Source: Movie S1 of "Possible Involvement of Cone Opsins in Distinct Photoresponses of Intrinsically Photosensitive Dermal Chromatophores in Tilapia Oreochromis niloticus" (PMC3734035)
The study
The authors test which cone opsin genes are expressed in the caudal fin and in single pigment cells (chromatophores) of adult male Nile tilapia, and film how two types, melanophores and erythrophores, behave under light of different wavelengths. In chromatophores generally, pigment granules can gather inwards (aggregation) or spread outwards (dispersion).

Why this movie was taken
It is a time-lapse of melanophores at one wavelength. Pieces of split fin (epidermis removed) were cultured in the dark for 2 days, then perfused with PBS at 25°C in an otherwise dark room. The light is 500 nm, 13.9 log photons per cm² per s, for 10 min according to the caption. No genetic change or fluorescent marker is described; melanophores are seen by their own dark pigment granules (melanosomes). The paper does not name the small yellow-orange bodies in view. Single panel, colour CCD camera, no printed clock; frame interval and moment of light onset within the file are not stated. Scale bar 20 µm.

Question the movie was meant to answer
Do the melanophores' shape and the distribution of their pigment granules change during illumination, and if so, how and when?

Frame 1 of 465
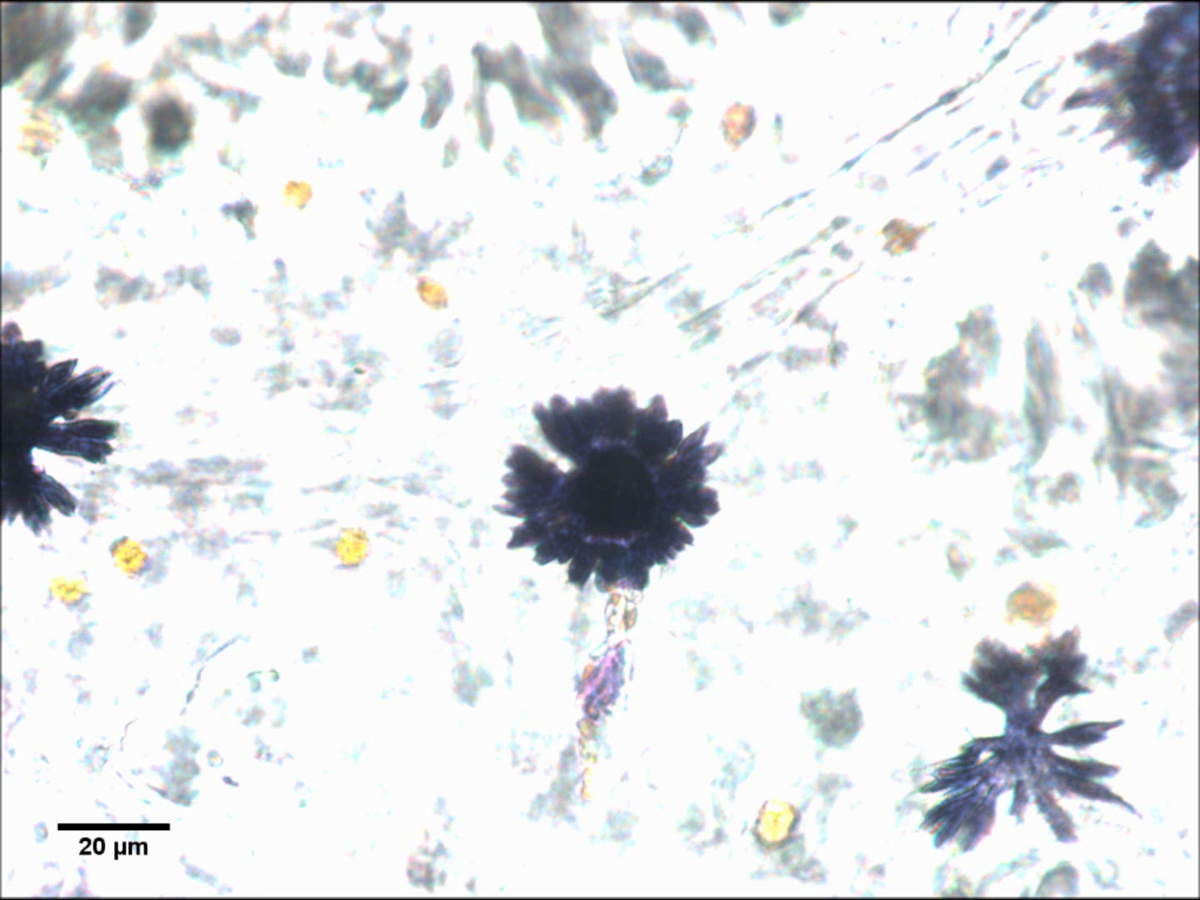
These melanophores are skin pigment cells that darken or pale the fin by moving melanosomes within a largely fixed, branched cell body. In fish melanophores generally, kinesin carries melanosomes outward along radial microtubules, dynein carries them back, and actin with myosin helps spread them. High cAMP favours dispersion and low cAMP favours aggregation (PMC9693263), usually under the control of sympathetic nerves and hormones. In isolated fin perfused with PBS, circulating hormones are gone and nerve input is probably weak, so the experiment asks whether 500 nm light can act on the cells directly, perhaps through cone opsins coupled to these motors.

The melanophores begin with their pigment only partly dispersed. In the central cell, melanosomes fill short, blunt, petal-like lobes around a dense middle, spanning about 40 µm. The cell at lower right already carries pigment out into separate branches and has a thinner centre. The two cells cut by the field edges also have pigment in short processes. Because only pigment gives contrast, these outlines mark where melanosomes are; membrane without pigment would be invisible, so how far the processes really reach cannot be told. The small yellow-orange bodies may be other chromatophores with gathered pigment, but that is a guess. One frame cannot show whether melanosomes are already moving or the light has begun acting.

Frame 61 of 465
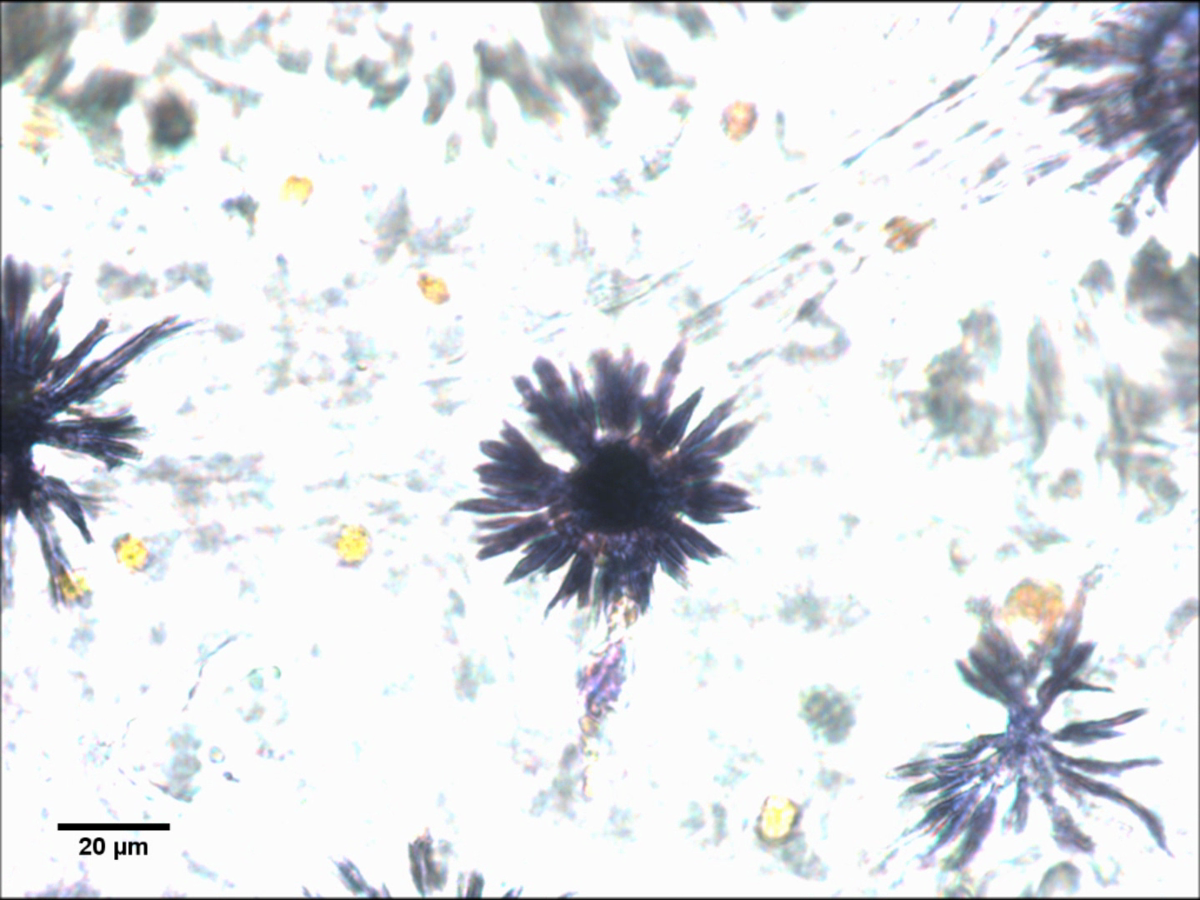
The melanophores are dispersing their pigment: melanosomes move outward in every one of these cells. The central cell spreads from the first fresh image onward, from about 40 to 53 µm, while its blunt lobes resolve into slender rays; the opening frames repeat a single image, so their stillness is not a lag in the cell. Gaps open around the core, as expected if existing granules are being redistributed, although the core itself stays dark. The cell at the left edge sends pigment about 13 µm farther along one process. The lower-right cell, already branched, drives pigment about 15 µm farther along one branch past its neighbouring orange body, and another melanophore's tips enter at the lower edge.

Net kinesin-driven transport, favoured by higher cAMP, probably drives this, with melanosomes filling existing processes. Extension of the processes themselves would look the same here. The yellow-orange bodies keep their spacing to within about a micrometre, so general tissue stretching is unlikely. The largest one, beside the lower-right cell, does broaden, so it may be a chromatophore dispersing too, or the processes passing it may blur its edge. The shared direction suggests a common trigger, but with light onset unknown, 500 nm light cannot yet be separated from perfusion or drift after dark culture.

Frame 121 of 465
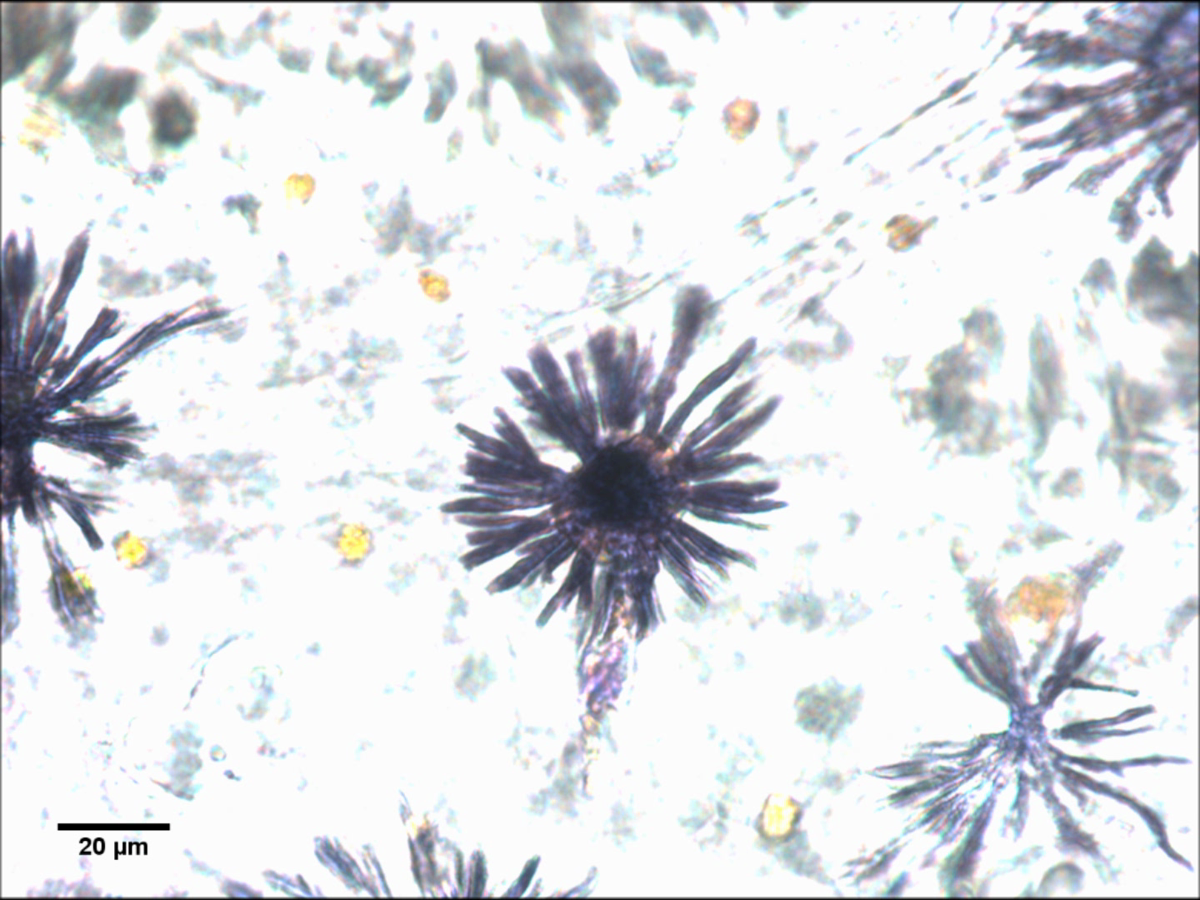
The melanophores are still dispersing, and the central cell now begins to draw on its core. Its pigment widens from about 54 to 62 µm, and the core becomes mottled and less opaque by the end, whereas earlier it stayed dark. This strengthens the case for redistribution of existing melanosomes.

The rays do not advance together. One on the upper side runs ahead early, gaining roughly 10 µm and ending in a dense club on a thinner neck, while several right-hand rays lengthen mainly late in the interval. The club suggests melanosomes pile up where a process widens or their tracks end, so delivery probably depends on each process's geometry and microtubules, even if cAMP rises cell-wide.

The left-hand cell's long process gains another 10 µm or so, and more rays enter at the lower edge. The lower-right cell adds only about 5 µm along the branch that passes the orange body and a few micrometres elsewhere, probably because its pigment has already travelled far along its processes. Shared dispersion still favours a common cue, but does not identify light as that cue.

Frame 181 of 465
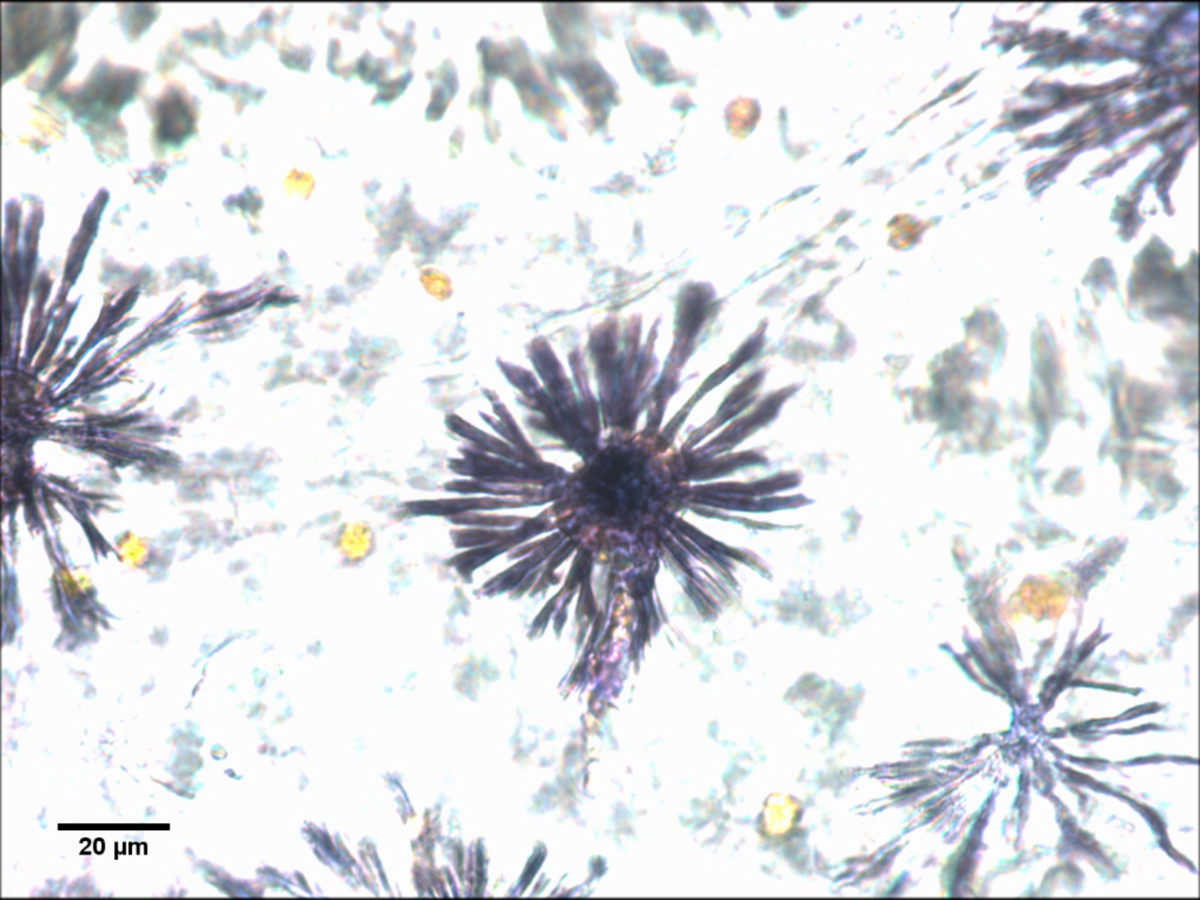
The melanophores are still dispersing, but their processes are now at different stages. In the central cell, pigment widens from about 62 to 74 µm, partly because one thin ray breaks ahead of its neighbours midway through the interval. The core lightens and turns more granular, so melanosomes from the cell body are probably feeding the rays. Pigment also runs several micrometres down the flanks of the coloured strand against the cell's lower edge, so processes probably lie along it; what the strand is cannot be told.

The club-ended ray that led earlier has almost stopped while others advance. This supports a local limit, such as crowding or the end of its tracks, rather than loss of the outward signal across the cell. The left-hand cell's long process fits a similar delivery pattern: pigment advances another 13 µm or so, fairly steadily, and gathers near its tip while the stretch behind thins. Its other rays lengthen too, fraying into separate strands, consistent with transport along several tracks.

The lower-right cell barely spreads; whether its processes are full or only paused cannot be told. Nothing here reveals whether light drives the outward bias.

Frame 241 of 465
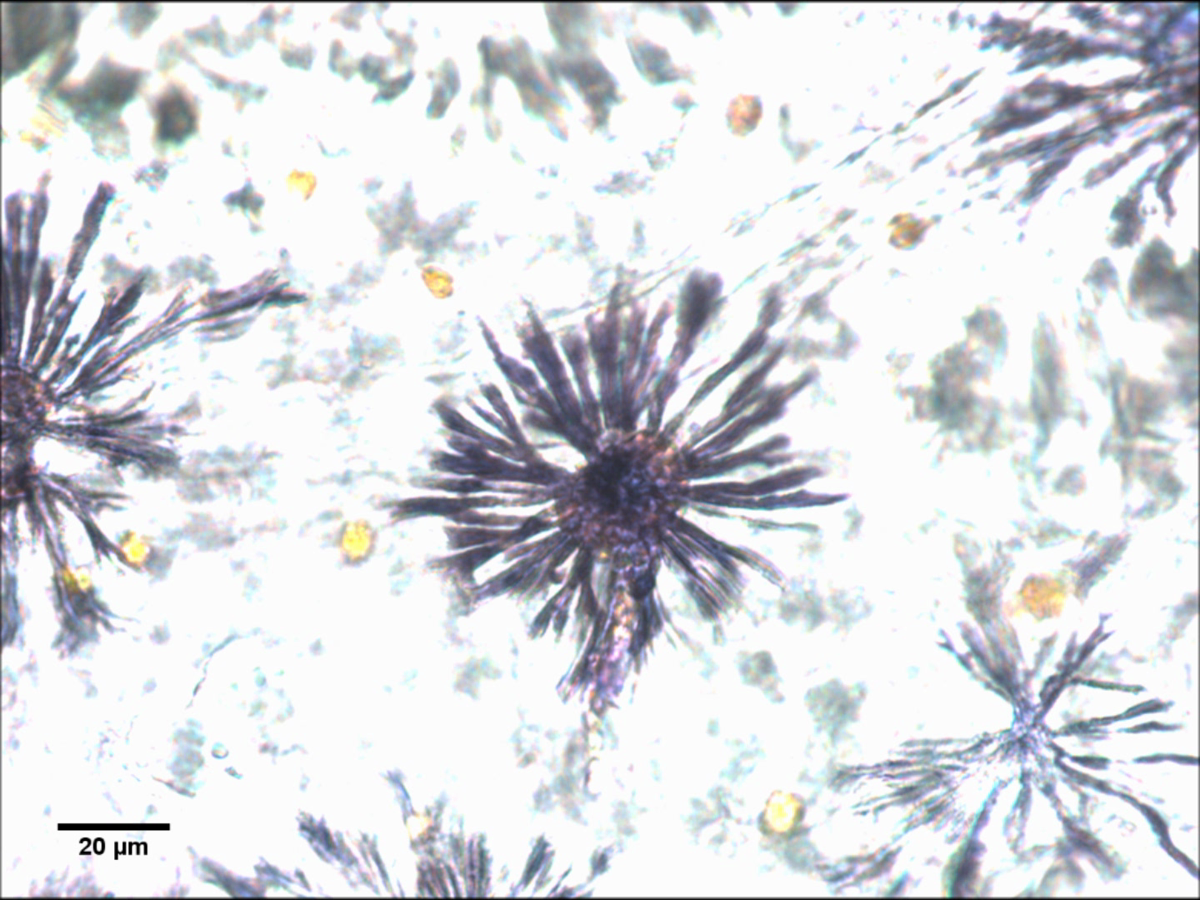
The melanophores are still dispersing, but the spread is slowing as several processes pause. In the central cell, pigment widens from about 74 to 82 µm. Most of this is on one side, where the rightmost ray gains some 6-7 µm at a steady pace; the leading ray on the opposite side adds 2-3 µm early and then holds, and the lower rays barely move. Several upper rays push out thin, pointed tips early on, then nearly stop, and the club-ended ray stays almost stationary. Narrow tips ahead of broad, dense shafts suggest melanosomes entering the tapering ends of existing processes, although membrane growth is not excluded. The core loosens further at its margin but remains the darkest part, so it still holds a reserve.

In the left-hand cell, pigment in the long process gains only 1-2 µm after about 13 µm before, and the lower-right cell is nearly static. The upper-right cell still advances by several micrometres. No pigment visibly retreats, so the outward bias persists; unequal starting distributions, crowding or process length could explain the staggered stops.

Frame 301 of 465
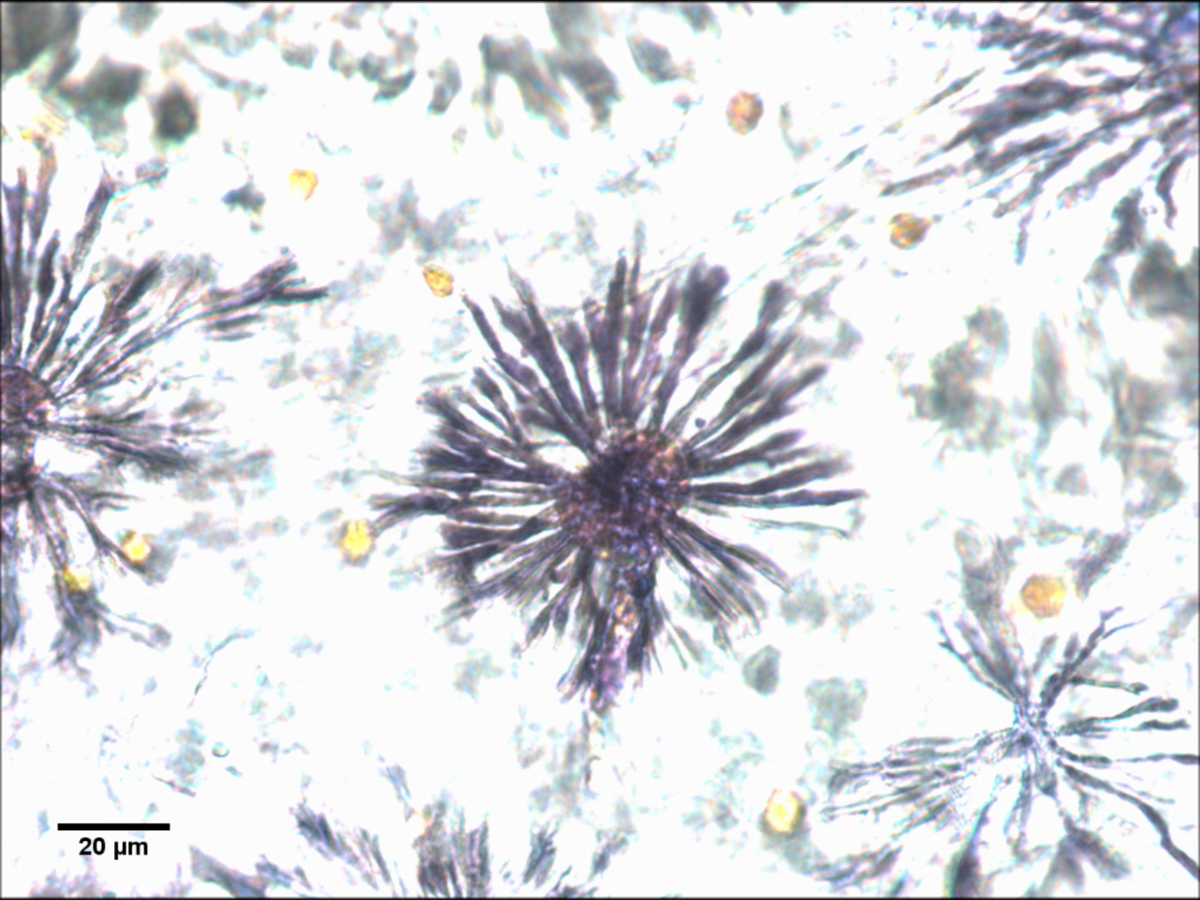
The melanophores are still dispersing, and some rays that had stalled move again. Pigment in the left-hand cell's long process gains about 4 µm and separates into distinct strands. Some of the stops were therefore probably pauses, as melanosomes waited in dense tips until outward transport carried them into narrower branches.

In the central cell, pigment widens from about 82 to 88 µm, on both sides: the leading left ray creeps forward by about 2 µm, and the right tip steps out by some 3 µm in the second half. Upper rays extend further as thin points, while the club-ended ray hardly advances, so its local limit still holds. The upper-right cell spreads most, with one ray advancing more than 10 µm, whereas the lower-right cell adds only a few micrometres at some tips. These unequal advances without visible retreat suggest a lasting outward bias, with track geometry and pigment supply setting each ray's timing.

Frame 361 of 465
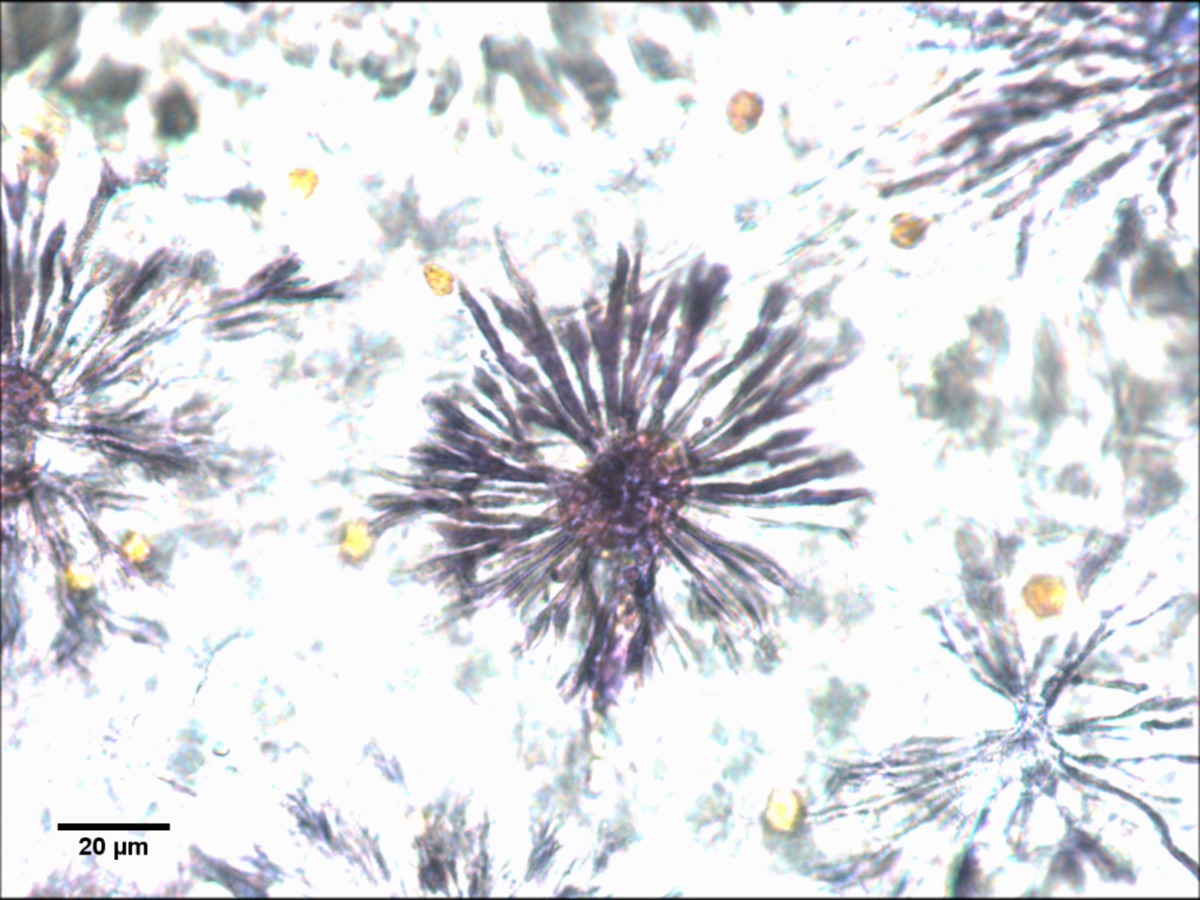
The melanophores are still dispersing, but they now mostly redistribute melanosomes within territory already reached. In the central cell the right tip gains only 1-2 µm and the left tip holds, so the width grows by about 2 µm, from 88 to 90. Filling is patchy: pigment in the upper-right rays spreads a few micrometres into wider, fainter ends, and one upper-left ray extends by roughly 7 µm as a faint point. The club-ended ray still holds. The core keeps paling, and on average it is now about as dark as the densest ray segments, though its darkest patches still show a reserve.

The left-hand cell's long process gains about 3 µm at its tip while the stretch behind thins, probably because pigment leaves faster than the cell body resupplies it. The upper-right cell, so active before, now mainly loosens into sparser rays. In the lower-right cell the centre pales and faint, broken pigment runs up to 10 µm beyond an upper branch's former tip, so this cell had room left to disperse. Continued outward movement without retreat suggests the dispersing signal persists, with pigment supply and process length increasingly limiting spread.

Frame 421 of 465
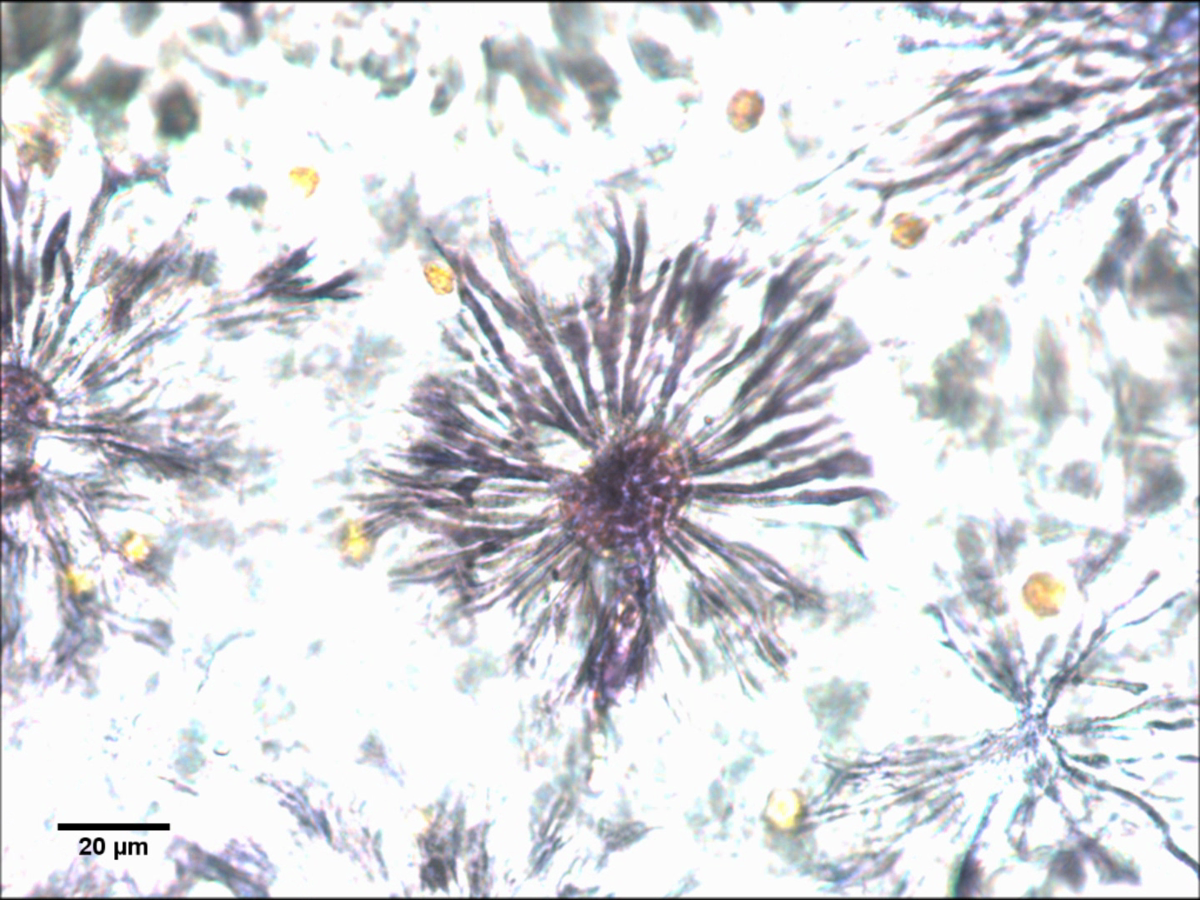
The melanophores keep dispersing, and the central cell regains ground. Its pigment widens from about 90 to 95 µm through gains on both sides, while on the upper side one ray advances roughly 8 µm and another slips past a yellow-orange body as a thin point, mainly in the second half. The club-ended ray loosens into a broader, fainter end, so its stop was probably a long pause, with packed melanosomes slowly entering finer branches, rather than the end of its process.

At the lower right of this cell, a dark, almost isolated streak fills a fine branch while the strand leading to it thins to almost nothing, suggesting clusters move along tracks already there. The left-hand cell's long process gains about 2-3 µm as its tip forks, still thinly supplied from behind. The upper-right cell also moves again: one ray forks beside a yellow-orange body and gains about 6 µm, and another advances roughly 8 µm. The lower-right cell's tips are nearly static, but fine gaps in one upper branch fill in. The central core has paled yet still holds dense pigment, so supply alone is unlikely to limit this cell; delivery into its rays probably does. No pigment visibly retreats.

